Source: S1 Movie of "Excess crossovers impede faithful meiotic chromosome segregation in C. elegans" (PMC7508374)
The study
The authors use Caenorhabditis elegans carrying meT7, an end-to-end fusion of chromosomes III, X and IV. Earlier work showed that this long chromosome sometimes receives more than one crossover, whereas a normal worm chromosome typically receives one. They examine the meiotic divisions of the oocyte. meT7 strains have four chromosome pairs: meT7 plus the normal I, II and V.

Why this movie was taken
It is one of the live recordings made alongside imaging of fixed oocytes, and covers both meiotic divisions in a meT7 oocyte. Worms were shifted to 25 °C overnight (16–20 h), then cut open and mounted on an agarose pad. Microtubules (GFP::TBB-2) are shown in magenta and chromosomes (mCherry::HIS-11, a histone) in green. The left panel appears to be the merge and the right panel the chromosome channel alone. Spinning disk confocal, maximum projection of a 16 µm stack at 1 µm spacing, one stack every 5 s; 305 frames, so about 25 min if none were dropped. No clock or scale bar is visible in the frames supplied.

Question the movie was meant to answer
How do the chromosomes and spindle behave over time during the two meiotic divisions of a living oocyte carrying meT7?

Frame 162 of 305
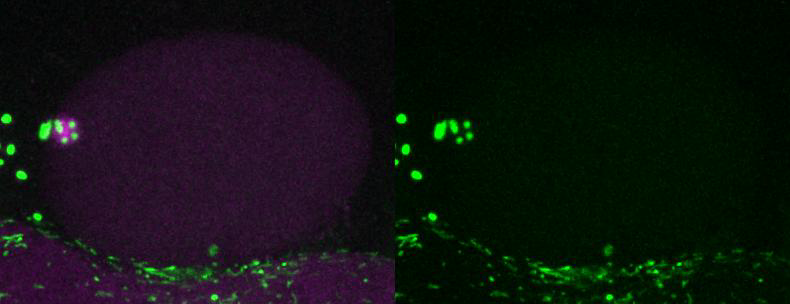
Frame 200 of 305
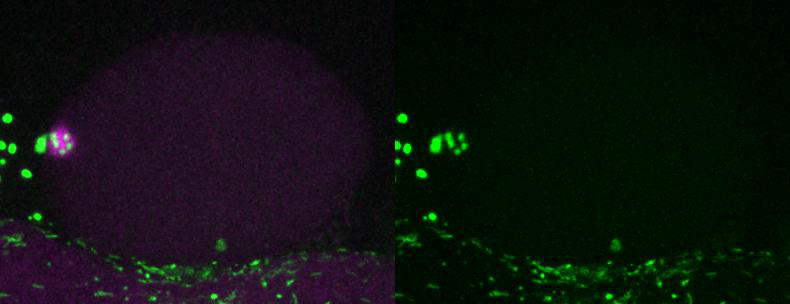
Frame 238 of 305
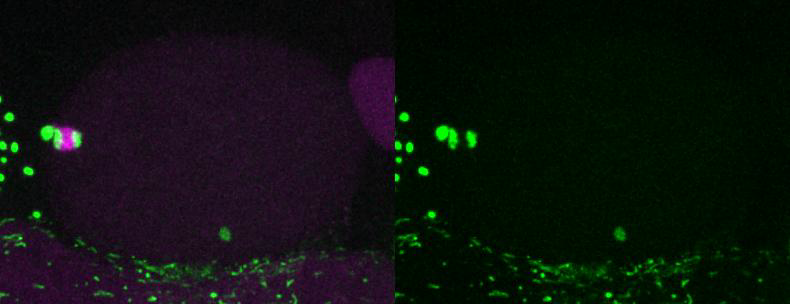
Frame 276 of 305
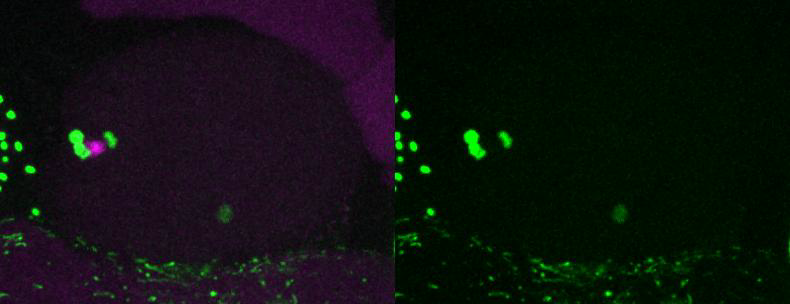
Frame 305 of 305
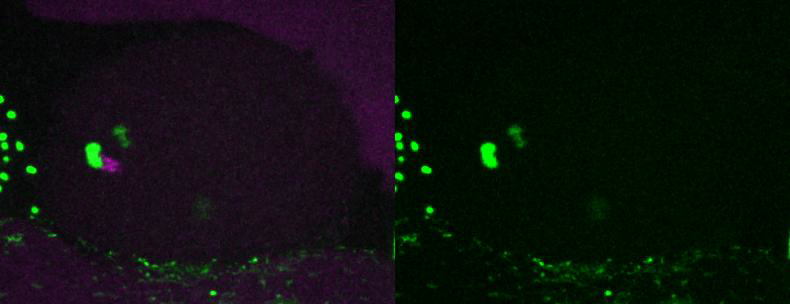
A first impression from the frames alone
First polar body chromatin rounds up as anaphase II begins, as if a tether is released. Seen: the polar body chromatin is an elongated slab with one corner drawn toward the strand through frames 148-218. By frames 226-235 it is a smooth ball, just as the retained bodies split and form two parallel sets. Inference: the strand may pull on this mass and be released or slackened at anaphase II. One possible cause is that cohesin left in the meT7 link is cut only by the second wave of separase. Alternatives are the cortical set moving up and relieving tension without breakage, or unrelated compaction. The masses touch afterwards, so breakage itself is not seen.

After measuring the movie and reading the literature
Polar body chromosomes round up; tether release unproven
In one worm egg whose discarded chromosomes are still tied to those kept inside, the discarded mass becomes round as the second division starts, but nothing in the movie shows the tie letting go, and in another egg without a tie the mass also became round during that division.

What cannot be settled comes first. Whether the tether is cut, slackens or plays no part is untested: cohesin was not imaged, separase was not blocked, and my pixel test of continuity is not decisive. In S1 the path between polar body and spindle chromatin brightens from about 104 to 250, but in S3, with no tether, simple contact raised the same measure from about 20 to a median of 128 and a maximum of 200.

After meiosis I in this meT7 oocyte the discarded chromatin stays linked by a strand to chromatin kept for meiosis II. The first reader saw the discarded mass, elongated and drawn out at one corner, become a ball as anaphase II begins. In this one oocyte that is right in outline. Aspect ratio drops from 1.49 before separation (209-218) to 1.31 just after (219-222), then slowly to 1.05. A step at separation plus a slow decline fits best, and no decline is resolved between frames 204 and 217. My earlier statement that rounding began before separation is withdrawn. The shape was not steady beforehand, however: it went from 1.72 to 1.35 and back to 1.58 with the strand present, which may be turning in projection. The smooth ball appears only from about frame 235.

The evidence on cause is mixed. The gap closes as the mass rounds, which suits slackening, but shape does not follow distance before onset (r = -0.07) and runs the opposite way afterwards (r = -0.32). Figure 6A row v appears to be this oocyte, and the authors mark a tether at all six anaphase II time points; that is their reading and the best argument against cutting. The polar body and cortical set stay in contact to the end.

Comparison cases are few. Of four scoreable untethered sequences, one (row ii) clearly rounds during anaphase II, one (row i) becomes compact late, wild type is already round, and S3 rounds mostly before. Of two tethered sequences, v rounds and vi does not. Row ii meets the first reader's own refutation test, but one montage scored by eye cannot show that rounding is general.

The source paper reports the tether's fate: the tethered chromatid left with the second polar body in four of five such movies. Fixed tethered polar bodies appear in Figures 5B, 7C and S5. Polar body shape is not discussed in passages read, though Figure 6A shows it.

I judge an intact tether with ordinary rounding, turning or slackening most likely (about 60%) and cutting unlikely (about 10%). What remains new is one aspect-ratio trace with a step at anaphase II onset, in one egg.

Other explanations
1. Tether cut or released at anaphase II, for example by separase (about 0.1). For: step at 218-219. Against: no gap or recoil seen, and the authors mark the tether to 1060 s. A break hidden by contact, saturation and blur is not excluded; cohesin was not imaged.
2. Slackening of an intact tether as main cause (about 0.25, within the 0.6). For: drawn-out corner; gap closes at the step. Against: AR fell to 1.35 at 181-195 with distance unchanged, and the AR-distance correlation is absent before onset and negative after it.
3. Ordinary PB rounding without tether (about 0.2, within the 0.6). For: row ii; S3 rounds untethered. Against: only 1 of 4 scoreable untethered sequences rounds clearly at this stage.
4. Turning of a slab in projection (about 0.25, partly within the 0.6). For: AR wanders both ways before onset; row ii's elongation changes direction from frame to frame. Against: AR stays 1.05-1.09 over 246-270 while the pair turns.
5. Segmentation artefact (below 0.05): visible by eye and at two thresholds.

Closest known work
PMC7508374 (opened; nearest): same phenomenon and apparently the same oocyte; reports the tether's fate and shows the rounding in Fig 6A row v. Left as new: only an AR time course in one oocyte with a step at anaphase II onset.
PMC6007928 (opened, passages): live mCherry-H2B imaging of chromatin linkages in worm meiosis; linkages in meiosis II in 19/19 lem-3; slx-4 embryos; no PB shape in passages read.
PMC4174578 (opened, passages): REC-8 cohesion lasts to anaphase II; makes the separase idea plausible, does not test tethers.
PMC7760350 (opened, passages): ascidian PB1 tethered via PB2 (15/15) through a structure defined as a midbody, not a chromatin bridge.
One search for PB chromatin rounding in worms found nothing relevant; weak negative.

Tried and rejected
Withdrawn from my first version: that rounding began 75 s before separation, and that the brightening link shows the tether is intact. Both failed when tested. A watershed merged or split the PB in many frames; one script crashed; later outlines were filtered by area. PB intensity was rejected for saturation. S2 could not be used. Figure montages were scored by eye only.

